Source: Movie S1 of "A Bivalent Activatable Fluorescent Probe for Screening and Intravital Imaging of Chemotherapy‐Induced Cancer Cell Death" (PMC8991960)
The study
The authors make Apotracker Red, a small cyclic peptide dye designed to light up when it binds phosphatidylserine, a lipid exposed on the surface of apoptotic cells. They test it in cultured cells and in living mice with breast tumours.

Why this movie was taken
It belongs to the intravital two-photon imaging of mammary tumours in MMTV-PyMT;ACTB-ECFP mice. The probe (650 ng) was injected into the tail vein and the gland exposed by skin-flap surgery. Some mice had received cisplatin (10 mg/kg, intraperitoneal) 72 h before the probe and others were untreated; which group this is is not stated. Channels recorded were ECFP (expressed by the mouse's cells), second-harmonic generation, and Apotracker Red. The colours here are not explained; probably green is ECFP, blue is second harmonic, and red to yellow is the probe. Single panel, 31 frames; the printed clock runs from 0 to 200 min. Scale bar length not given.

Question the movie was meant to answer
Is there probe signal in the living tumour, where is it, and how does it behave over hours of continuous imaging?

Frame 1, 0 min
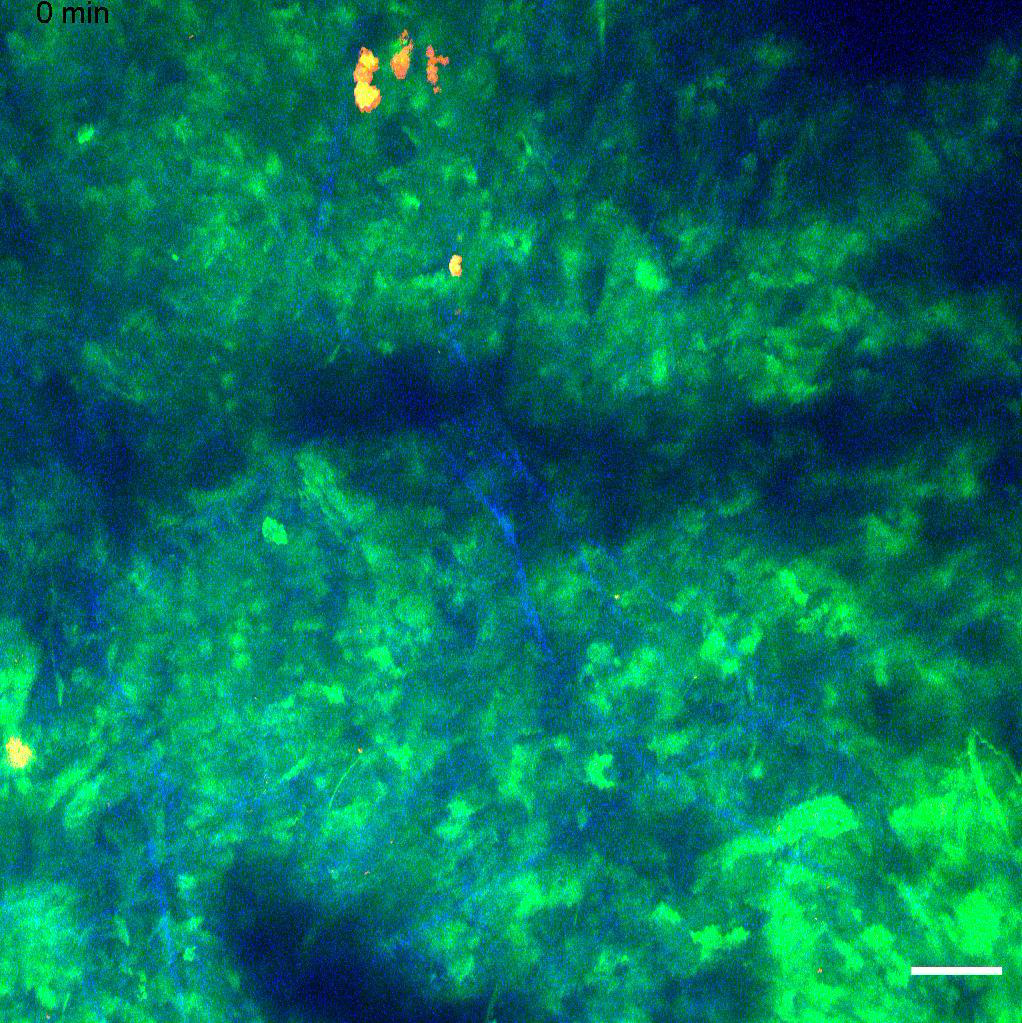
In this mammary tumour, carcinoma cells driven by the PyMT oncogene grow among stromal and immune cells, supported by collagen. ECFP, expressed from the actin promoter, probably marks host and tumour cells alike. It fills dense, uneven cell masses here, with some cells or cell groups much brighter than their neighbours. Thin second-harmonic strands show sparse fibrillar collagen, some crossing an ECFP-poor band between two cell masses; that band could be matrix, fat, a vessel or only a shadow from something above the tissue.

Living cells keep phosphatidylserine on the inner leaflet of the plasma membrane using flippases. In apoptosis, caspases inactivate these and activate the scramblase Xkr8, so the lipid reaches the surface, where phagocytes recognise it and clear the cell; viable tumour cells under calcium stress can also expose it, reversibly (PMC12592367). Apotracker Red should light up on binding it, so the experiment asks where dying cells lie and how long they persist.

At the start, the tumour already contains probe-positive material, but very little. Three neighbouring clumps, a smaller isolated body and one beside or in a bright ECFP-positive cell stand out, with a few scattered puncta, while most tissue is unlabelled. The clumps look lobed, as if fragmenting, but all are drawn out along the same axis, so tissue movement during the scan may make the lobes. This fits focal apoptosis, but cells that engulfed labelled debris, necrotic cells or autofluorescence could look similar. One frame cannot separate these, or reveal whether cisplatin was given.

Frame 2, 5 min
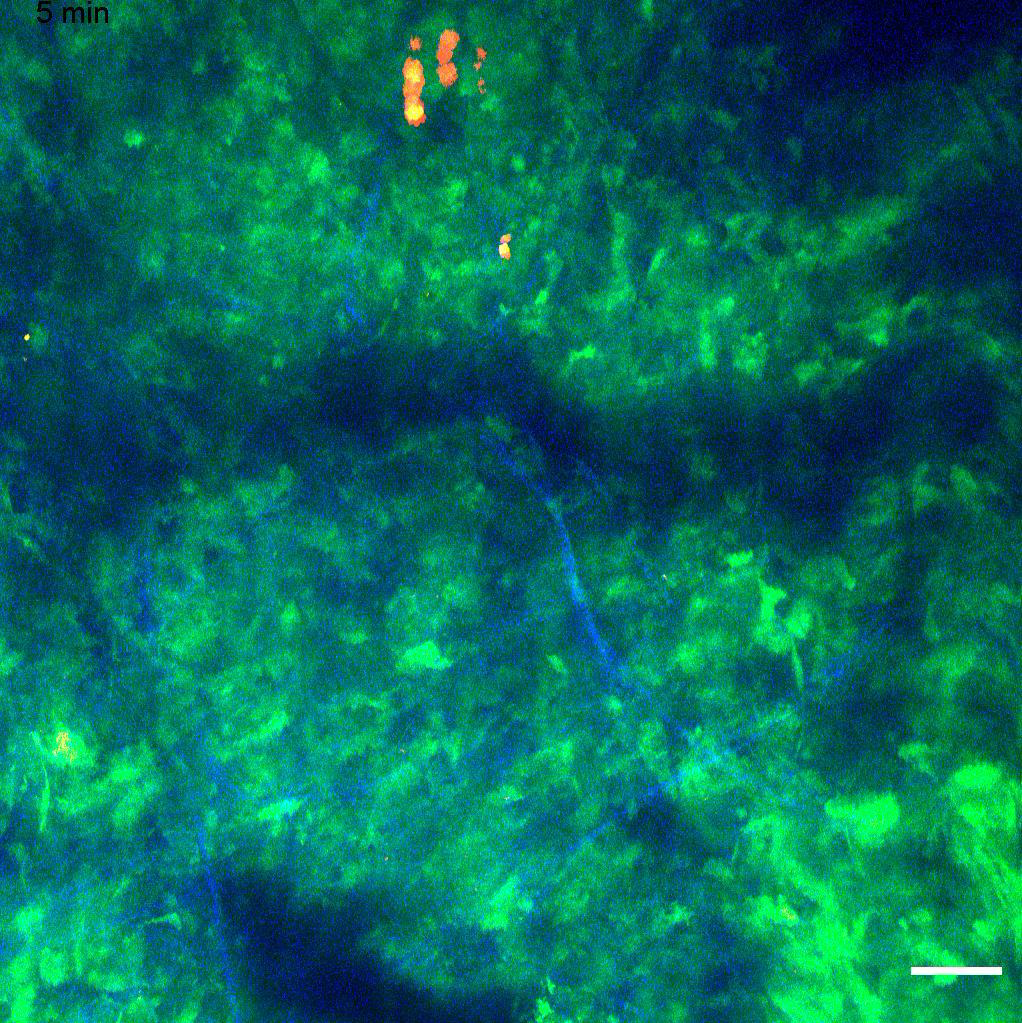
The tumour shows no clear new wave of cell death in these five minutes. The main probe-positive bodies persist and keep their neighbourhood while the whole tissue shifts sideways together by about half a scale bar, collagen included. Such a shared shift points to breathing, muscle relaxation or settling of the exposed gland, not cell migration. Different ECFP-bright cells and collagen strands have also come into view, so the optical plane has probably moved in depth.

That limits what can be read from shape. The largest clump now has a small separate piece, the smallest of its group appears as scattered bits, and the isolated body looks two-lobed. Apoptotic cells can bleb and fragment within minutes, but here the lobes of every deposit line up along the same axis, which independent dying cells have no reason to share. Movement of the tissue during scanning is the likelier cause, with a new slice through irregular bodies adding to it. The deposit in the bright ECFP-positive cell is fainter, which could likewise reflect depth and does not establish clearance. Persistence of the main signals fits probe retained on dying cells or debris, including material already engulfed by phagocytes.

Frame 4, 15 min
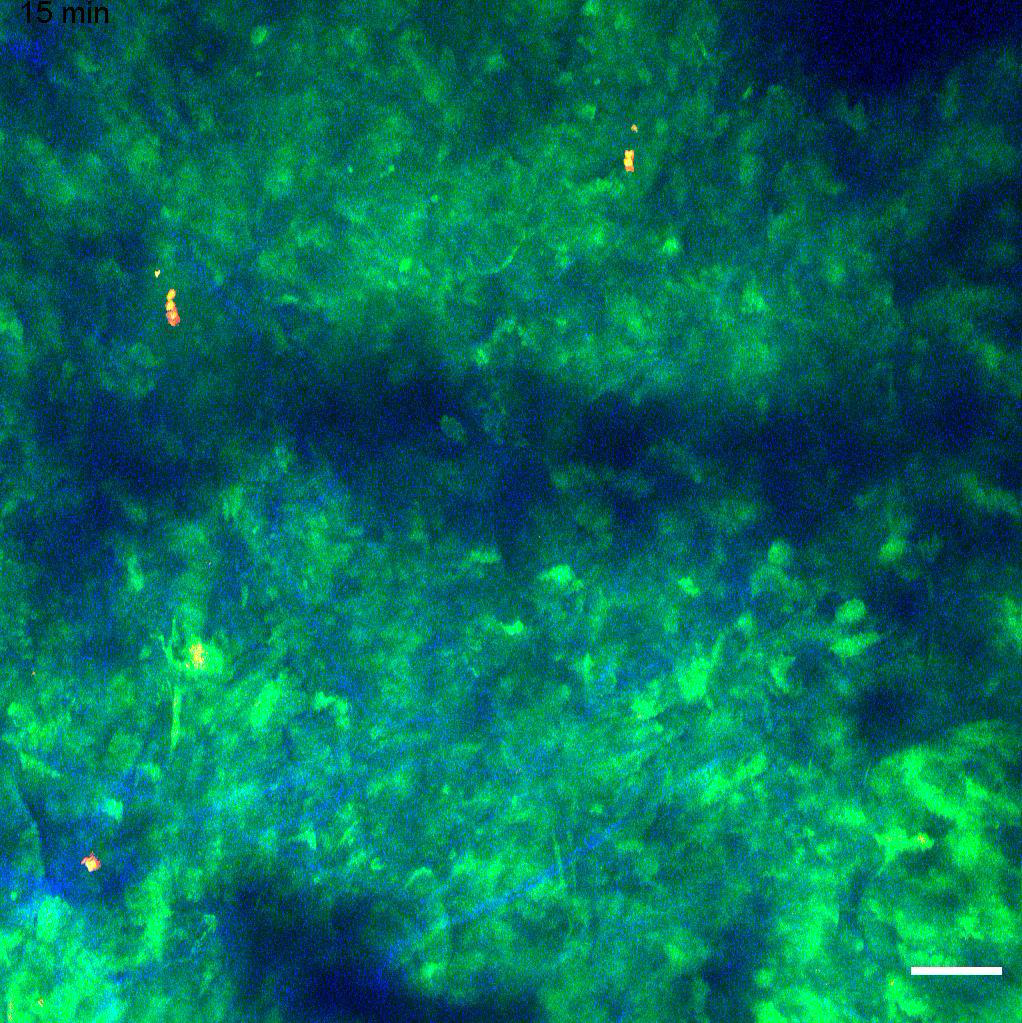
The tumour's dying material is being carried with the tissue, not cleared. Most of a large slide happens in the last five minutes, and the isolated body, the small punctum across the same cell mass and the deposit in the bright ECFP-positive cell, with its slender neighbour, all move by similar displacements. Separately crawling cells would not do that. The three large clumps have probably been carried out of view, and the fragment next to collagen has probably been carried in, so neither shows clearance or a new death.

The ECFP-poor band and the other dark areas have hardly moved since the start, although cells and collagen have slid about two scale bars. The band is therefore not matrix, fat or a vessel within this tissue; a shadow from something stationary above it fits better.

The deposit in the bright cell had dwindled to a few puncta at 10 min, with the cell still in view, and is distinct again now. That supports depth, not clearance, as the reason it looked fainter earlier. A stacked body beside the small punctum may likewise be an old deposit now better sectioned, although fresh phosphatidylserine exposure is possible.

A small spot lies in an irregular, ECFP-bright cell. This could be a phagocyte holding engulfed debris or a stressed cell exposing the lipid, and shape alone cannot decide.

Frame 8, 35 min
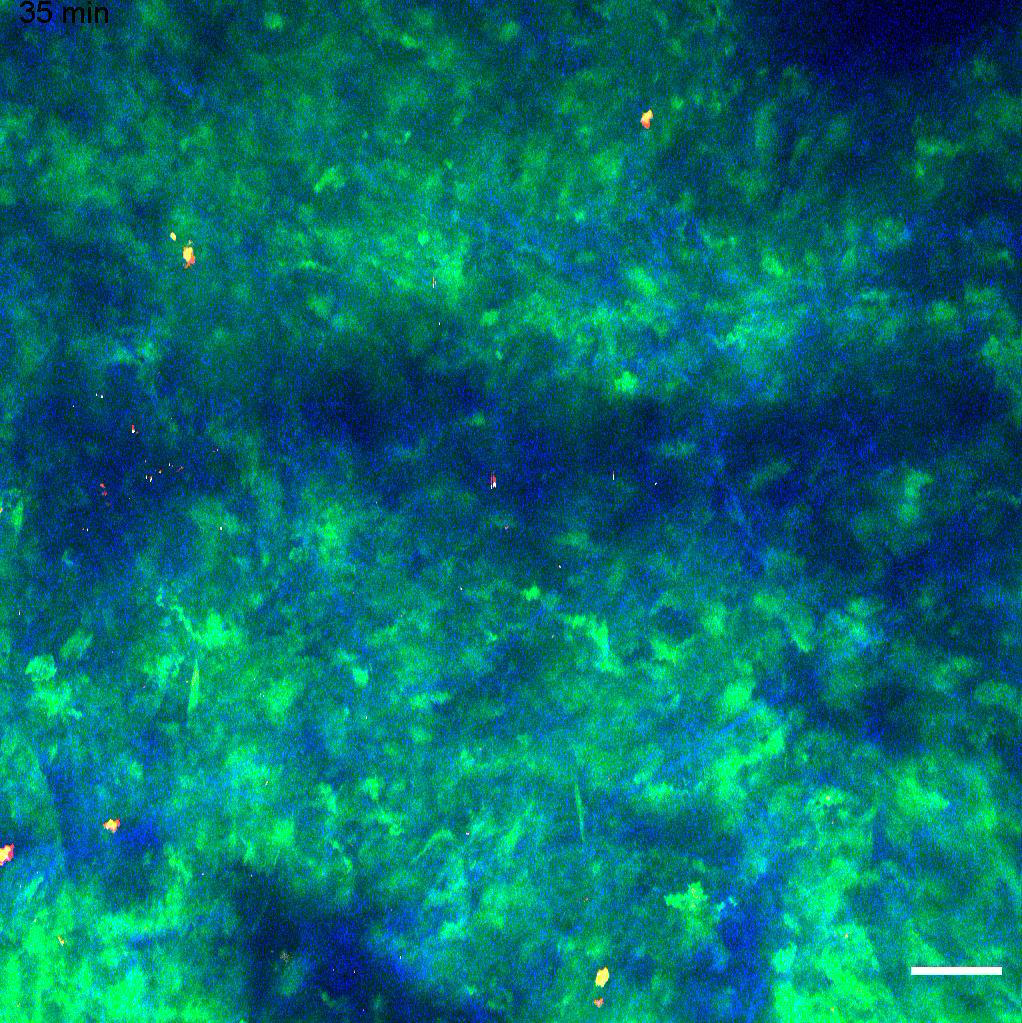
The tumour still shows no clear rise in cell death; it carries a few durable deposits through another slide, mostly between 25 and 30 min. The isolated body, the stacked body and the fragment beside collagen move almost equally, so the tissue carries them. The bodies now near the tissue's lower and left margins were probably carried or sectioned into view, not newly labelled.

At 20 min the isolated body, the stacked body and the fragment beside collagen all break into lobes about a quarter of a scale bar apart, along one shared axis, and by 35 min they are compact again. Tissue motion during scanning explains this better than simultaneous fragmentation that then reverses.

The second-harmonic channel is brighter by 35 min, but the darkest, tissue-poor corner brightens too, so this is mostly a detector or illumination change, not more collagen. Some ECFP-bright cells do change, so depth shifts as well. That can explain why the deposit in the bright cell is lost from 25 min with the cell still in view, although clearance remains possible. Its slender neighbour shows a probe-like core at 20 min that then weakens.

The irregular ECFP-bright cell shows its spot at 25 and 30 min but not at 20, which fits sectioning of attached or engulfed material; by 35 min the cell itself is out of view.

A faint cluster by the ECFP-poor band travels with the tissue from 20 to 35 min and could be apoptotic fragments. The many specks newly scattered around it are less certain: several are bright in all channels, suggesting detector spikes or autofluorescence.

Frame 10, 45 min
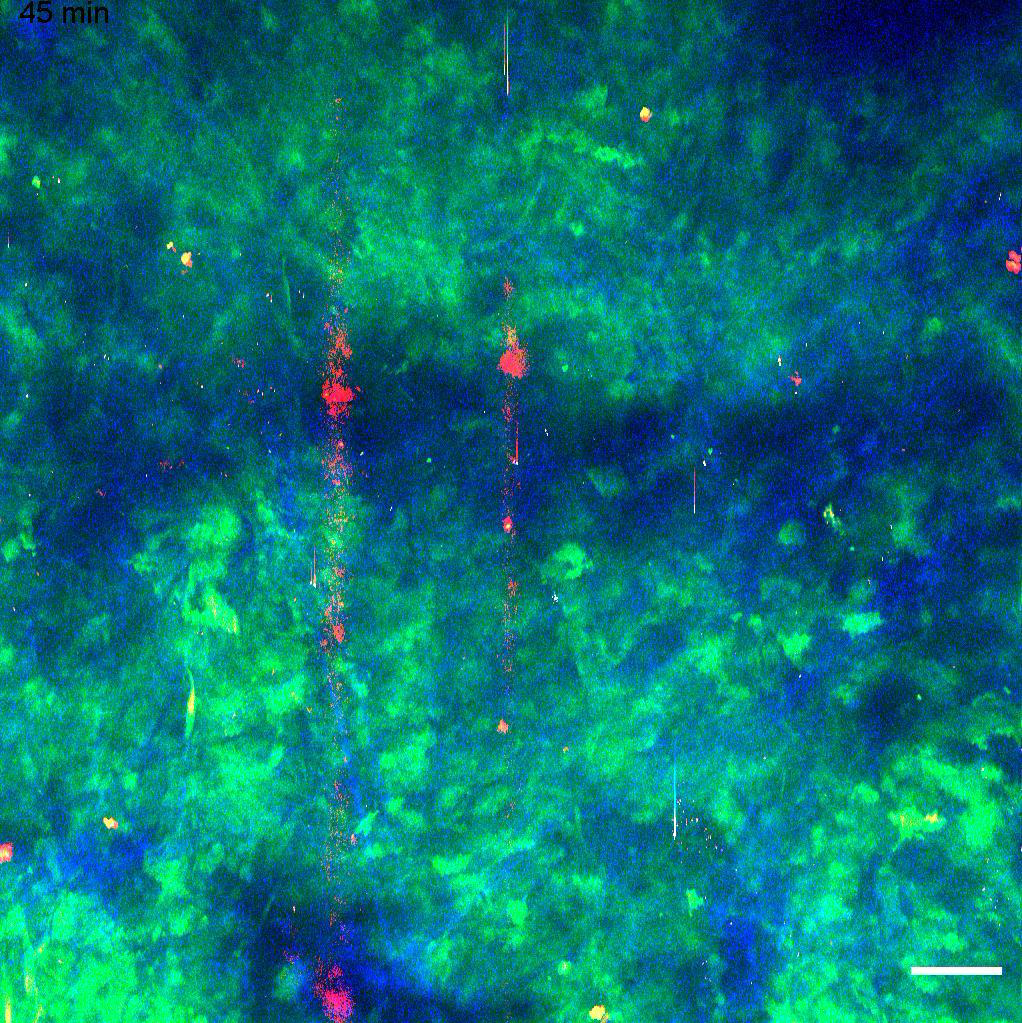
The tumour's established dying material persists, and nothing here shows a wave of apoptosis. Four older deposits barely move over ten minutes, fitting fixed or engulfed debris. The pair near the lower margin loses its upper piece by 40 min while a body near the lower one brightens, so the plane may have crossed a different lobe, though movement is possible.

The large probe-like patches lie in straight columns that cross cells and matrix alike and change place between 40 and 45 min; one at 40 min is in the ECFP channel. They are more likely drifting material or a scanning artefact than dying cells. A lobed body at the right margin is the exception: part of it was already at that spot at 40 min, so it may be real.

The irregular ECFP-bright cell lost at 35 min is back in place and holds probe-like spots at both 40 and 45 min, fitting uptake by a phagocyte or early lipid exposure. The slender cell's core, seen at 20 min and almost gone at 40, is bright again at 45. Another cell's bright core appears only at 40 min, when the cell itself is still in view. The plane has changed by 45 min, so neither the return nor the loss need be biological.

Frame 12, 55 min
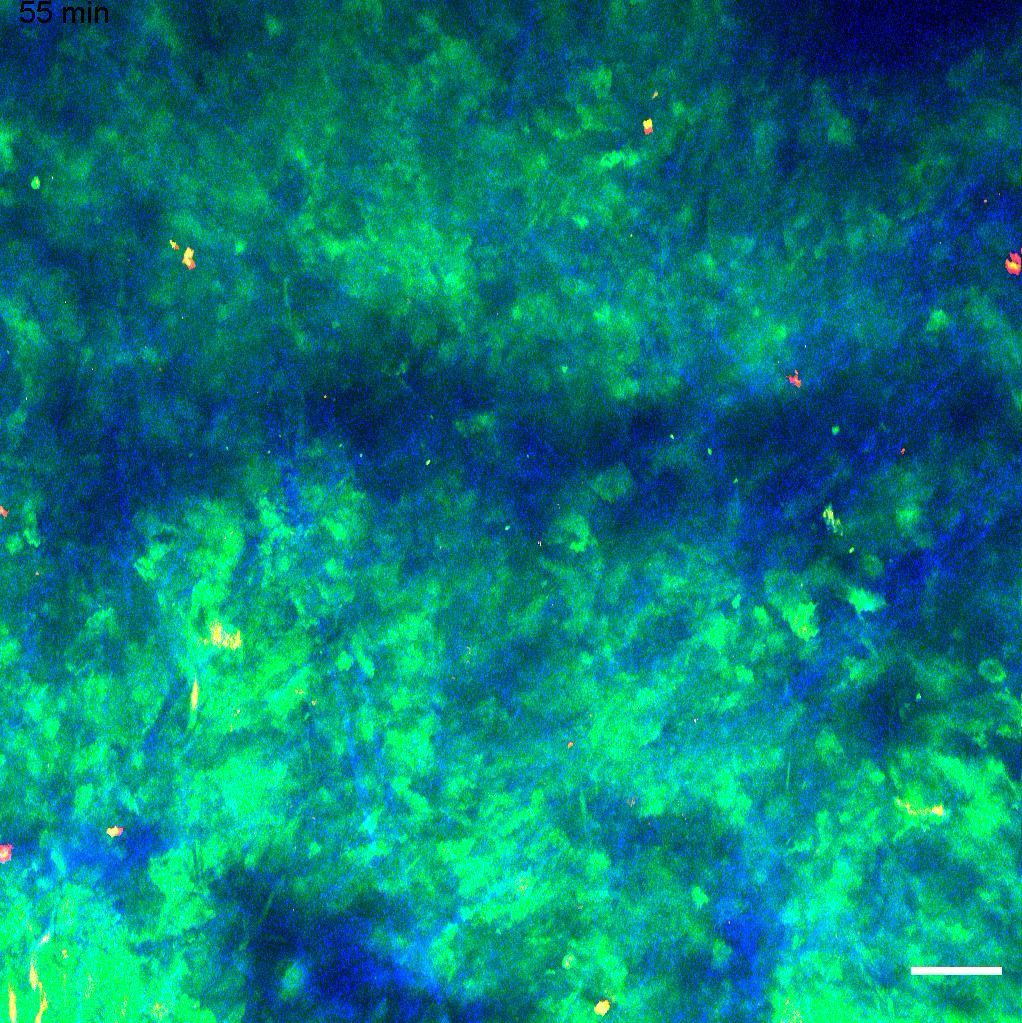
The tumour keeps its established dying material in place, while probe-like signal becomes clearer in some ECFP-bright cells. The straight columns are gone by 50 min, supporting drifting material or a scanning artefact, whereas the lobed body at the right margin stays, so it is probably a real object. Two compact deposits in the upper cell mass seem to split and rejoin between frames. Apoptotic fragments rarely reassemble, so tissue motion during scanning is likelier than fresh blebbing.

The broad ECFP-bright patch beside the slender cell, whose core stays bright throughout, is stronger at 50 min and still so at 55. This is the bright cell that held a deposit until 20 min, so the signal has returned rather than arisen. The irregular ECFP-bright cell now carries signal along much of its length, and elongated structures at the lower left also brighten. Phagocytes holding labelled debris could look like this, as could stressed cells exposing the lipid. However, different cells such as a ring-shaped one come into view by 55 min, so a depth change, bleed-through or autofluorescence could contribute.

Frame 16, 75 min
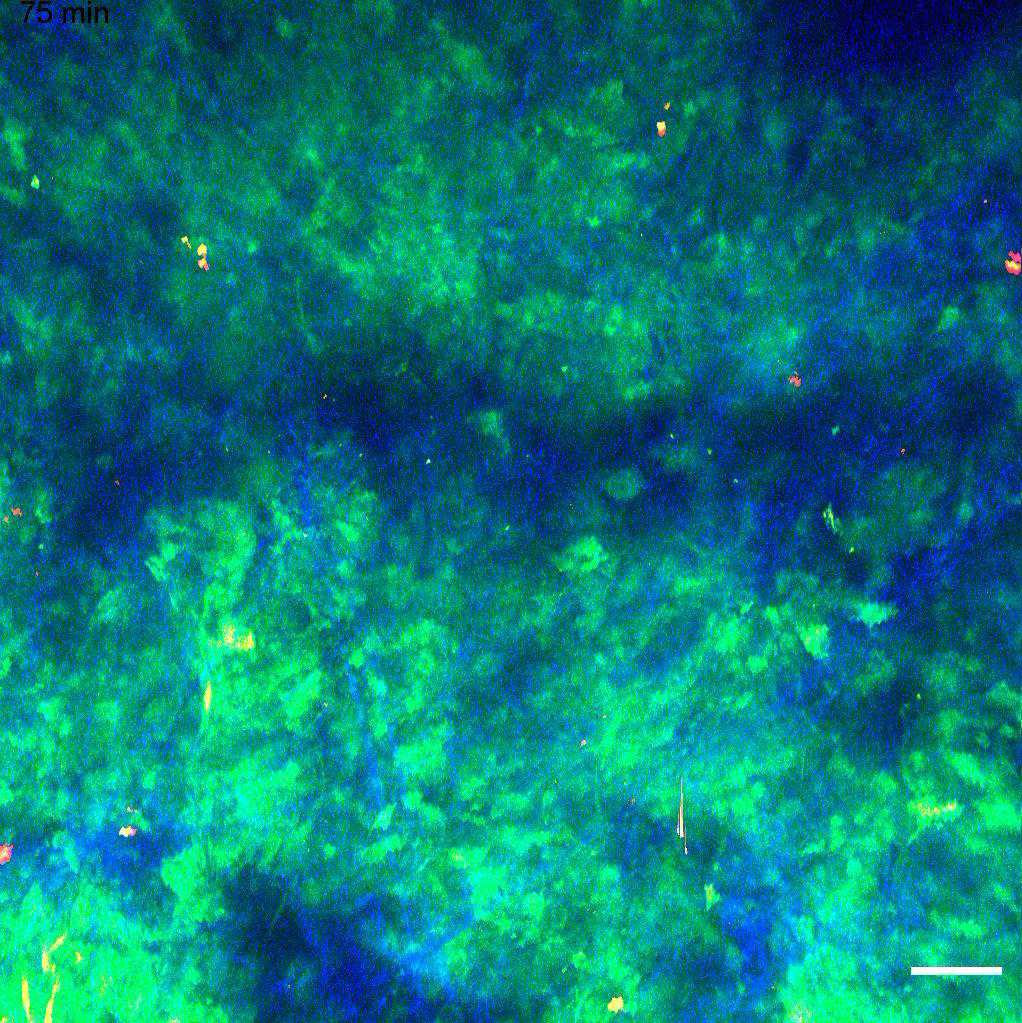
The tumour shows no sustained new cell death over these 20 minutes, but a slow drift now separates material held in the tissue from material that is not. Probe-positive bodies in both cell masses, the broad ECFP-bright patch, its slender neighbour's core and the streak in the irregular ECFP-bright cell all creep the same small distance, about an eighth of a scale bar, alongside unlabelled ECFP cells. This fits dying cells, debris or phagocyte cargo anchored in tissue.

The lobed body at the right margin, the red-shifted body above the ECFP-poor band, the left-margin clump and many specks along the band stay fixed while nearby cells pass. They are probably debris or dye on the coverslip, or in a separate immobile layer, so they should not be counted as apoptotic cells of this tissue.

The patch, the core and the irregular cell keep their signal even though the ring-shaped cell disappears by 60 min, so a lasting cellular source is plausible; uptake, lipid exposure and autofluorescence remain unresolved. The probe-like column at 70 min vanishes by 75 min, again suggesting an artefact.

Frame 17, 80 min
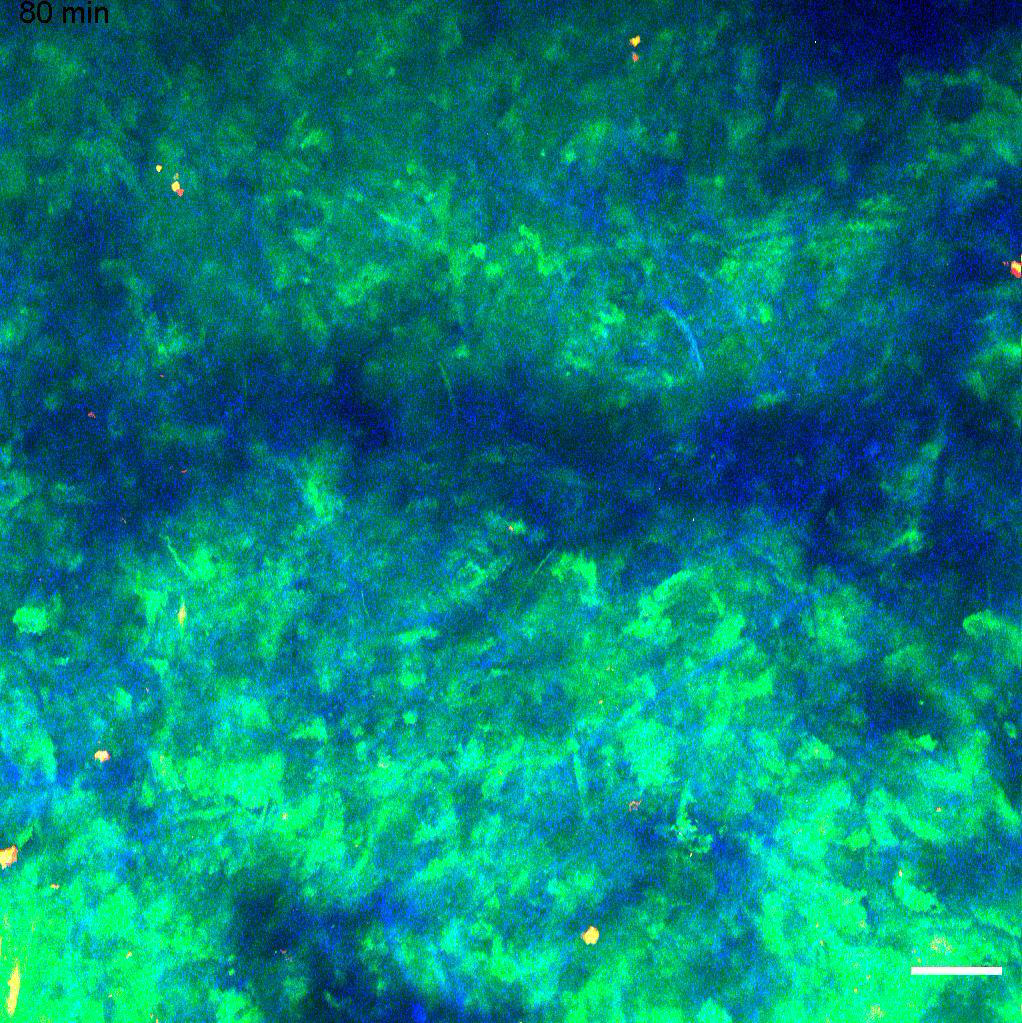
The tumour lurches as one piece, and its dying material goes with it. Deposits in both cell masses, including the isolated body near the lower margin, and the slender cell's core shift nearly the same distance within five minutes, almost a scale-bar length. That fits debris or dying cells anchored in tissue and moved by breathing or relaxation of the gland, not migration.

The lobed body at the right margin and the left-margin clump barely move through this slide, strengthening the case that they sit outside the moving tissue. The red-shifted body above the ECFP-poor band and most band specks disappear, however, and at least one speck appears to travel with the tissue, so my grouping of all these as one immobile layer was too broad.

The broad ECFP-bright patch loses its probe-like signal while the slender core keeps a weaker one. Because a curved collagen strand and different ECFP-bright cells have appeared, a new depth explains this better than clearance. Nothing indicates new apoptosis.

